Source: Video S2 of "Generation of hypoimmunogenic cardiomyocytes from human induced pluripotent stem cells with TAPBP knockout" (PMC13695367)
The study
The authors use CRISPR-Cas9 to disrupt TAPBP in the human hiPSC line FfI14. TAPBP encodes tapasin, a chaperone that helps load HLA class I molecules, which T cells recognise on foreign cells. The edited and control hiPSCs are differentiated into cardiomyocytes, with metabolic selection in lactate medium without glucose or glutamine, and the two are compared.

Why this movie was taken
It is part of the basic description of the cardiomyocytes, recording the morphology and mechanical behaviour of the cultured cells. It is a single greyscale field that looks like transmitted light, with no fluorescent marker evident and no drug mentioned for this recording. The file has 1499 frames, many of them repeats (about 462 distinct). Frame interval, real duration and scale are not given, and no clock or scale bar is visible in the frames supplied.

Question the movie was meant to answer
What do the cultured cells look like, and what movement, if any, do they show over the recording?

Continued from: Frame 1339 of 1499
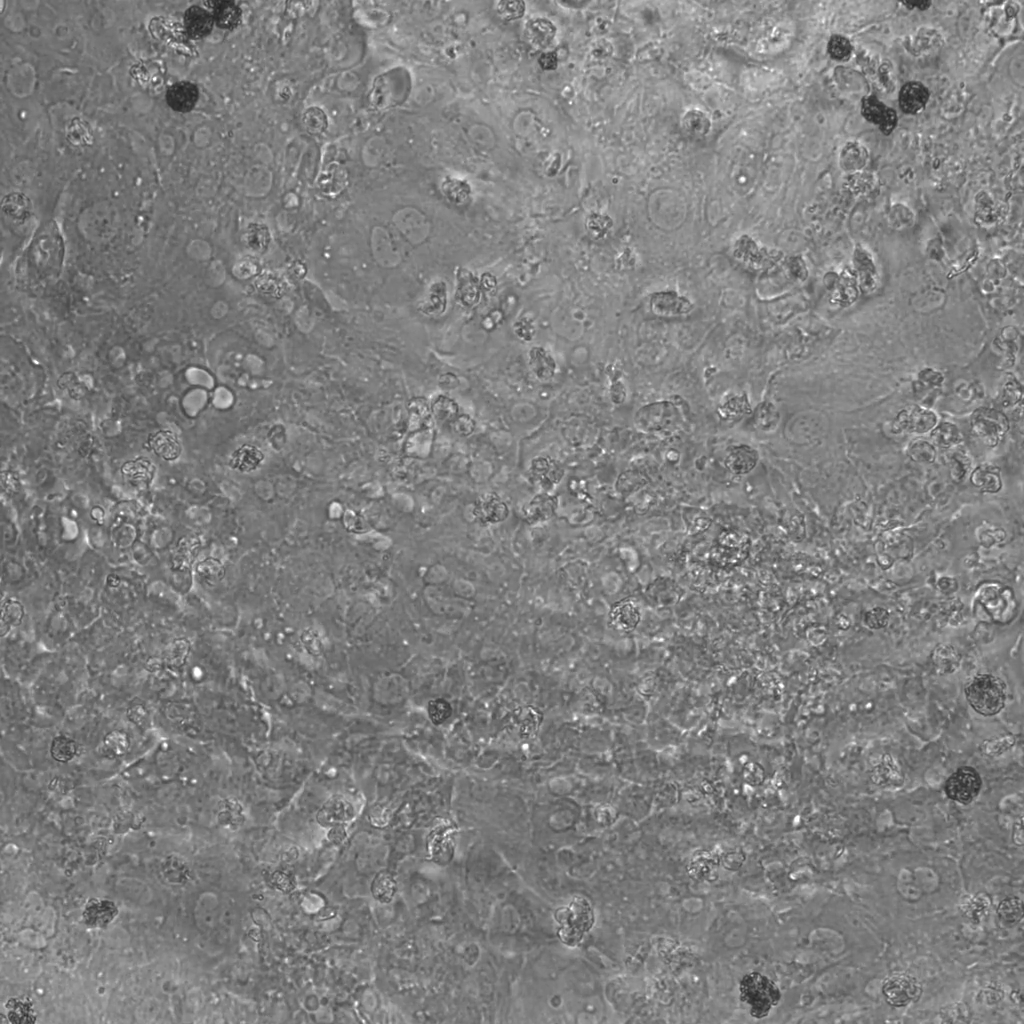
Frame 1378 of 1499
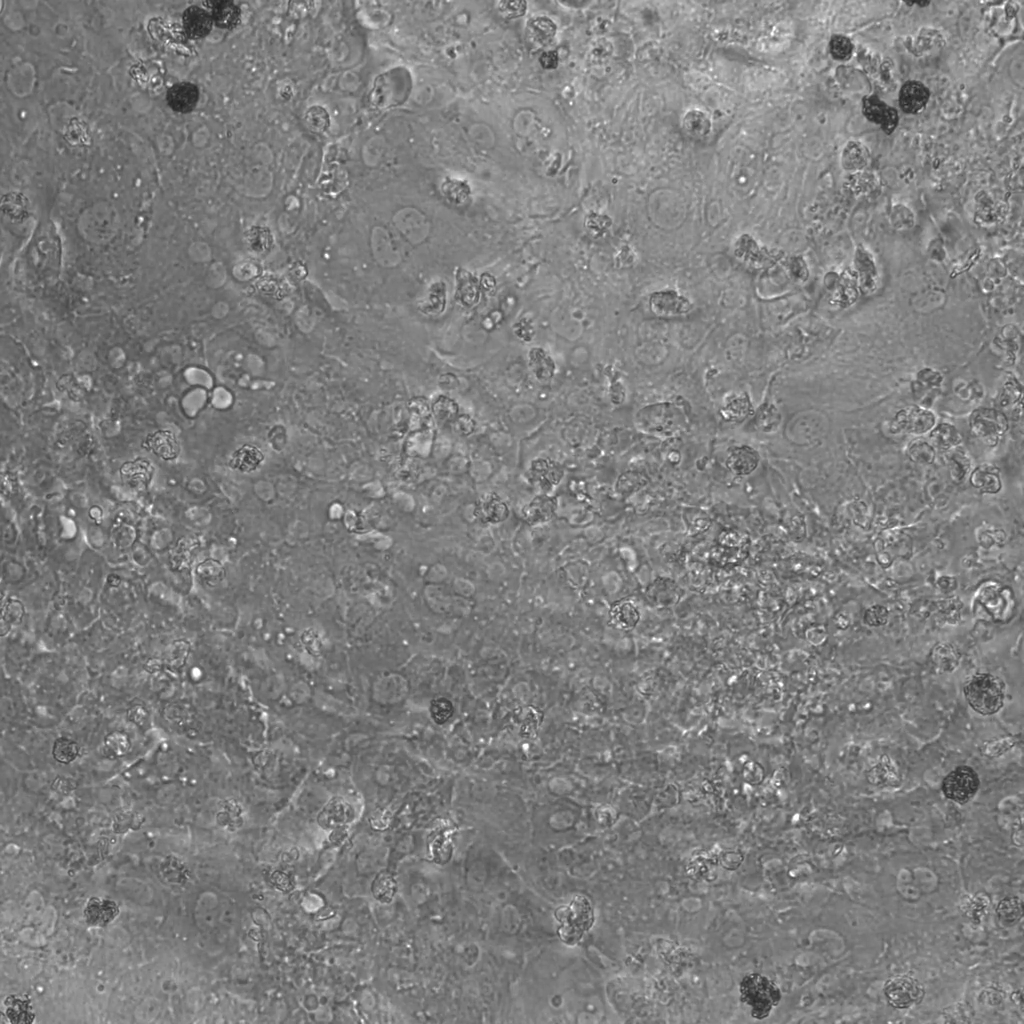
The sheet has finished relaxing after its fourth beat. Most of the remaining shortening is released by about frame 1363, leaving only a faint, slowing return by frame 1378. Bodies attached near the right side move inward, undoing the stretch seen at frame 1339, and cells elsewhere lengthen back; the nucleus right of centre stays crisp, and the two dark bodies at lower left close the last part of their gap.

The sheet was at least half shortened for about 120 frames in this beat, much as in the two before it, and again most of the letting-go took some 20 to 30 frames, longer than the onset. The inward motion on the right is best read as recoil of cells that relaxed early and had been stretched by late-relaxing neighbours, so no second weak contraction is needed to explain it. In cardiomyocytes, calcium reuptake and extrusion let cross-bridges detach while titin, cytoskeleton, junctions and adhesions restore length; neither force nor calcium is measured here. The closely repeated sequence argues that the same cells lead and lag each time.

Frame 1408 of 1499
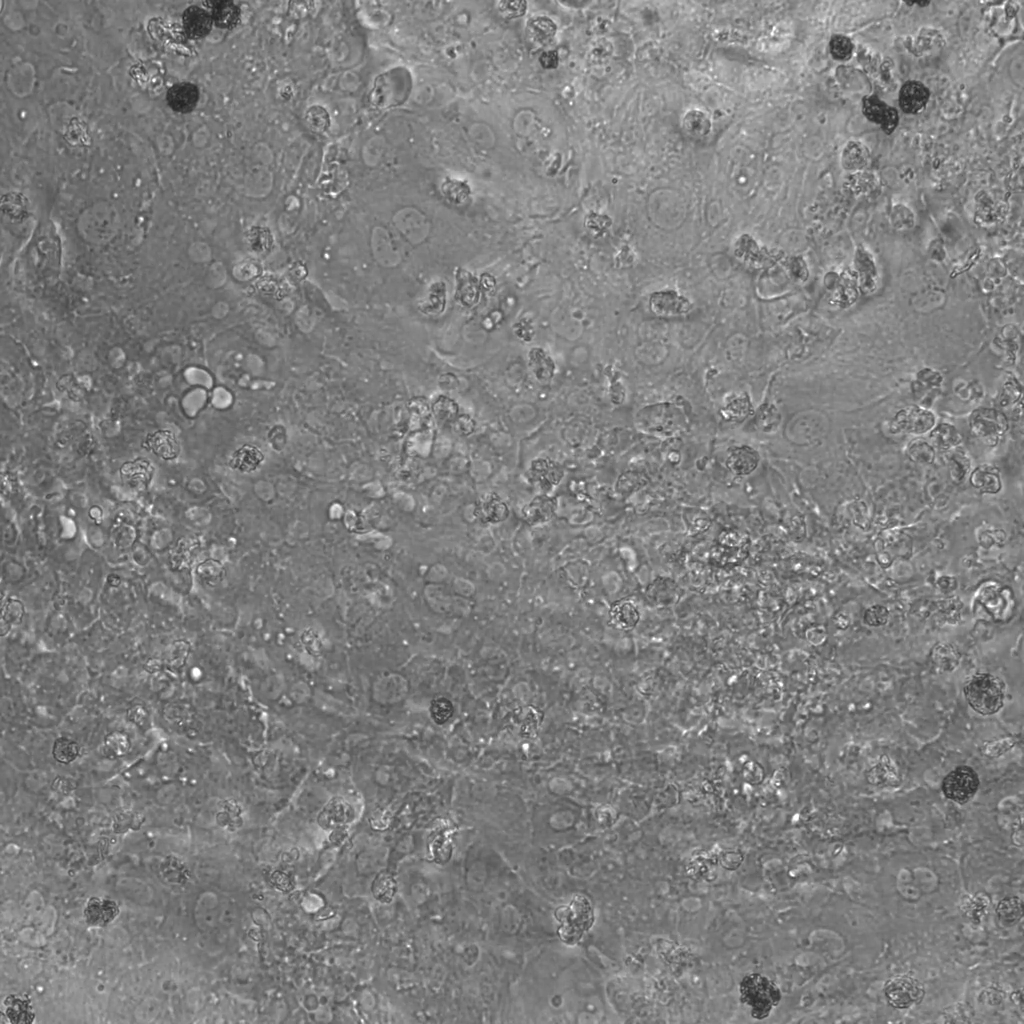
The sheet is at rest, and the slow tail of relaxation after its fourth beat has almost faded. The three-lobed cluster and paired nuclei on the left, the bodies near the right side and the two dark bodies at lower left all hold their places, and the nucleus right of centre stays crisp.

The bodies that moved inward near the right side have not moved back out, as expected if that motion completed the release, although steady residual tone would look the same. The sheet was similarly still about 170 frames after shortened frame 925, so the cells again seem to reach the same mechanical balance at a similar point in the cycle, probably with calcium low and most cross-bridges detached. This rest fits the roughly 310-frame spacing without testing it, and no beat interrupts it.

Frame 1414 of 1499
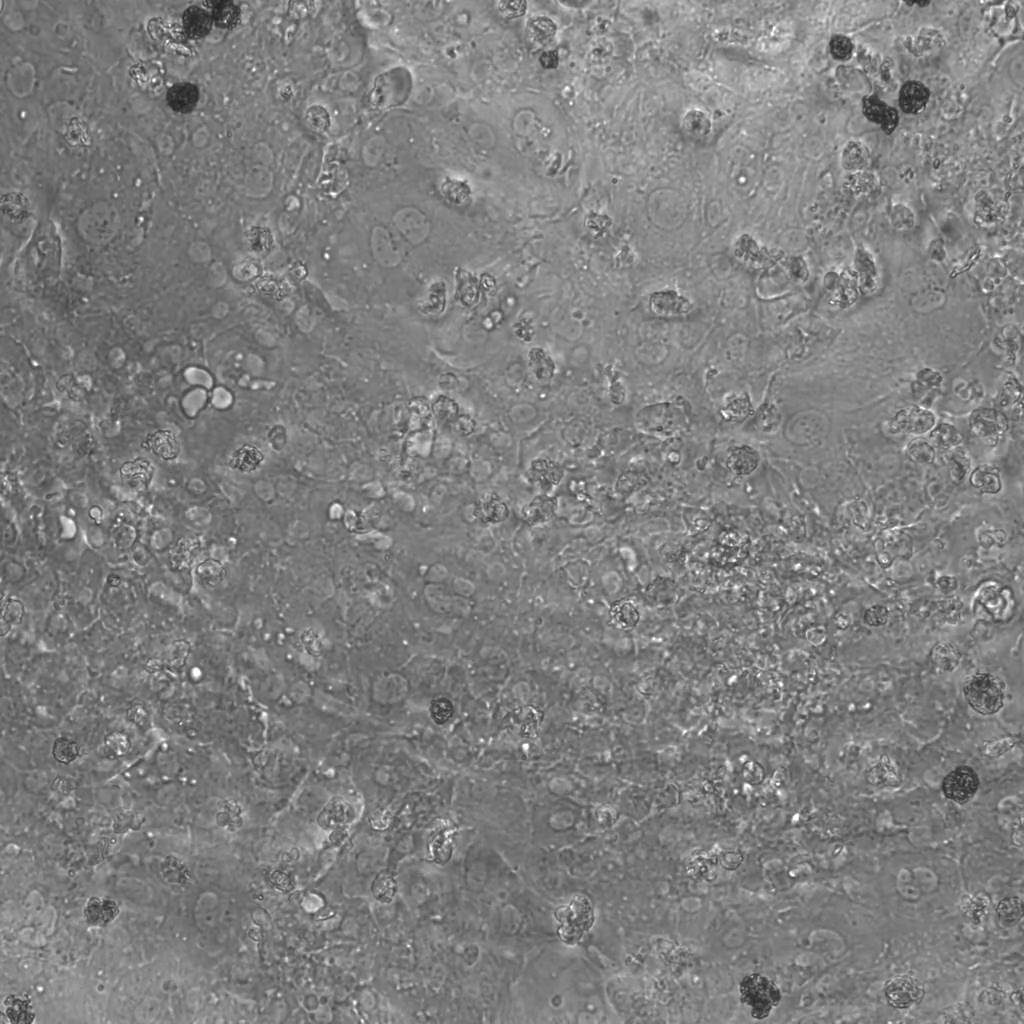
The sheet is still at rest, with no contraction or further settling visible over these six frames. The nucleus right of centre stays crisp enough to show several dark spots, probably nucleoli. The granular bodies around it and the fine processes at the edge of the crowded region also keep their places, so neither the stronger pullers nor the cells they stretch are changing length. Adhesions and cell junctions are probably holding the layer in balance while most cross-bridges stay detached, although steady low tension would look the same.

With so many repeated frames, this interval may contain only one or two distinct moments. It extends the rest to about 177 frames after shortened frame 1237, well short of the roughly 310-frame spacing, so the quiet is expected and does not test the rhythm or any effect of losing tapasin.

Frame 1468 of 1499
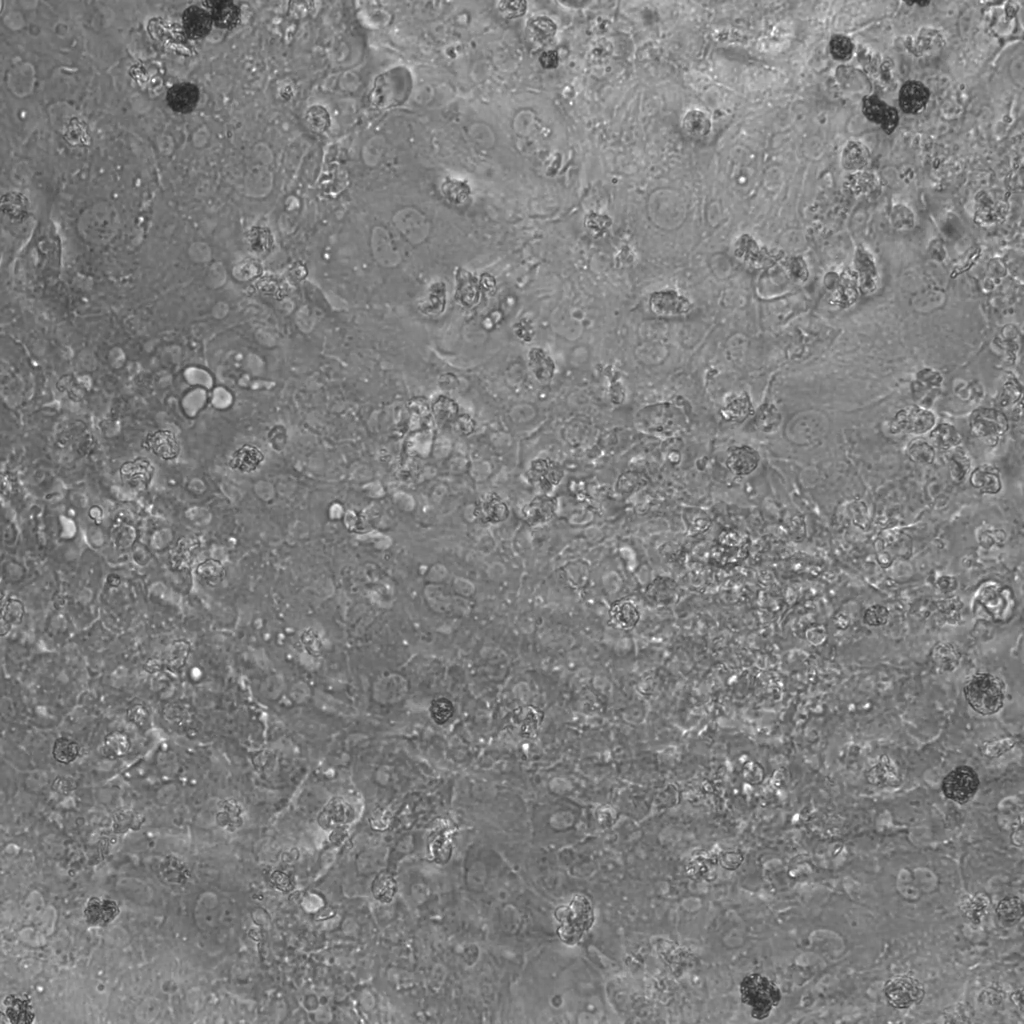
The sheet remains at rest, with no contraction through frame 1468. The nucleus right of centre keeps its crisp outline and dark spots, and the bodies near the right side and the two dark bodies at lower left hold their places, so the stronger pullers are not stretching their neighbours.

Each earlier beat kept the sheet shortened for about 120 frames, so a beat of that kind could not pass unseen within this interval; only a twitch much weaker or confined to a few cells could escape.

The rest has lasted about 105 frames since release ended near frame 1363, and the cells are about 231 frames past shortened frame 1237, still short of the roughly 310-frame spacing. If they are self-pacing, their membranes may be drifting slowly toward threshold, a step that produces no visible movement. The continued quiet fits that rhythm and does not suggest arrest or an effect of losing tapasin.

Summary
The cells form a flat, attached, mechanically coupled sheet that beats regularly, as hiPSC-derived cardiomyocytes would. Frame 1 falls early in a contraction; four more begin near frames 295, 604, 914 and 1224, 306 to 312 frames apart, with none between. Each beat has the same course: shortening is mostly reached within about 10 to 15 frames and starts almost together across the field, the sheet stays at least half shortened for about 120 frames, then most of the release takes about 20 to 30 frames and leaves a faint tail. Rest fills the remainder, including frame 1363 to the end.

Attached bodies are displaced by only a small fraction of a nuclear width and return close to their earlier places, so the sheet deforms without migrating. Strain is uneven and changes shape within each beat: frames 301, 616, 925 and 1237 catch the onset, whereas 1030 and 1339 catch the beginning of an uneven release. In cardiomyocytes generally, calcium release drives sarcomere shortening, and calcium removal with elastic recoil restores length. That machinery probably acts here, but neither calcium nor sarcomeres can be seen. No division or widespread detachment appears.

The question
The movie answers the question well for movement. It shows a flattened, nearly continuous layer with smooth oval nuclei, a crowded granular region and many rounded, probably dying bodies (frames 1, 577, 1468), and small, reversible, regular contractions. Bodies moving in opposite directions and back rule out focus or drift as the sole cause. The frame interval is not given; another study recorded hiPSC-derived cardiomyocyte motion at 150 frames per second (PMC7511828), and if that held here the sheet would beat about 29 times a minute, which is a guess. The study's companion recording, probably the control, beats the same way every 345 frames or so, each beat lasting about 135. One field of each, with genotype unlabelled, cannot show whether losing tapasin changes beating.

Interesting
1. Two dark bodies at lower left separate in every beat, by about 5% of their spacing. Cells there may be weak pullers, or non-cardiomyocytes, stretched by neighbours. I am confident of the stretch and unsure of its cause. Traction force microscopy followed by troponin T and α-actinin staining of the same field would test it.

2. Contraction starts almost together but ends unevenly: in frames 1030 and 1339 the right part of the crowded region is stretched past its resting size while cells toward the upper left are still shortened, with the same pattern each time. Early-relaxing cells may be pulled by late ones because action potential length or calcium removal differs. Confidence is good for the pattern and low for the cause. Wide-field voltage and calcium imaging of the same field would separate these.

3. Many bodies stay attached throughout. They could be dying cells left by lactate selection, or replating losses; confidence is moderate that some are dying. Viability and caspase staining before and after each step, in both genotypes, would tell.

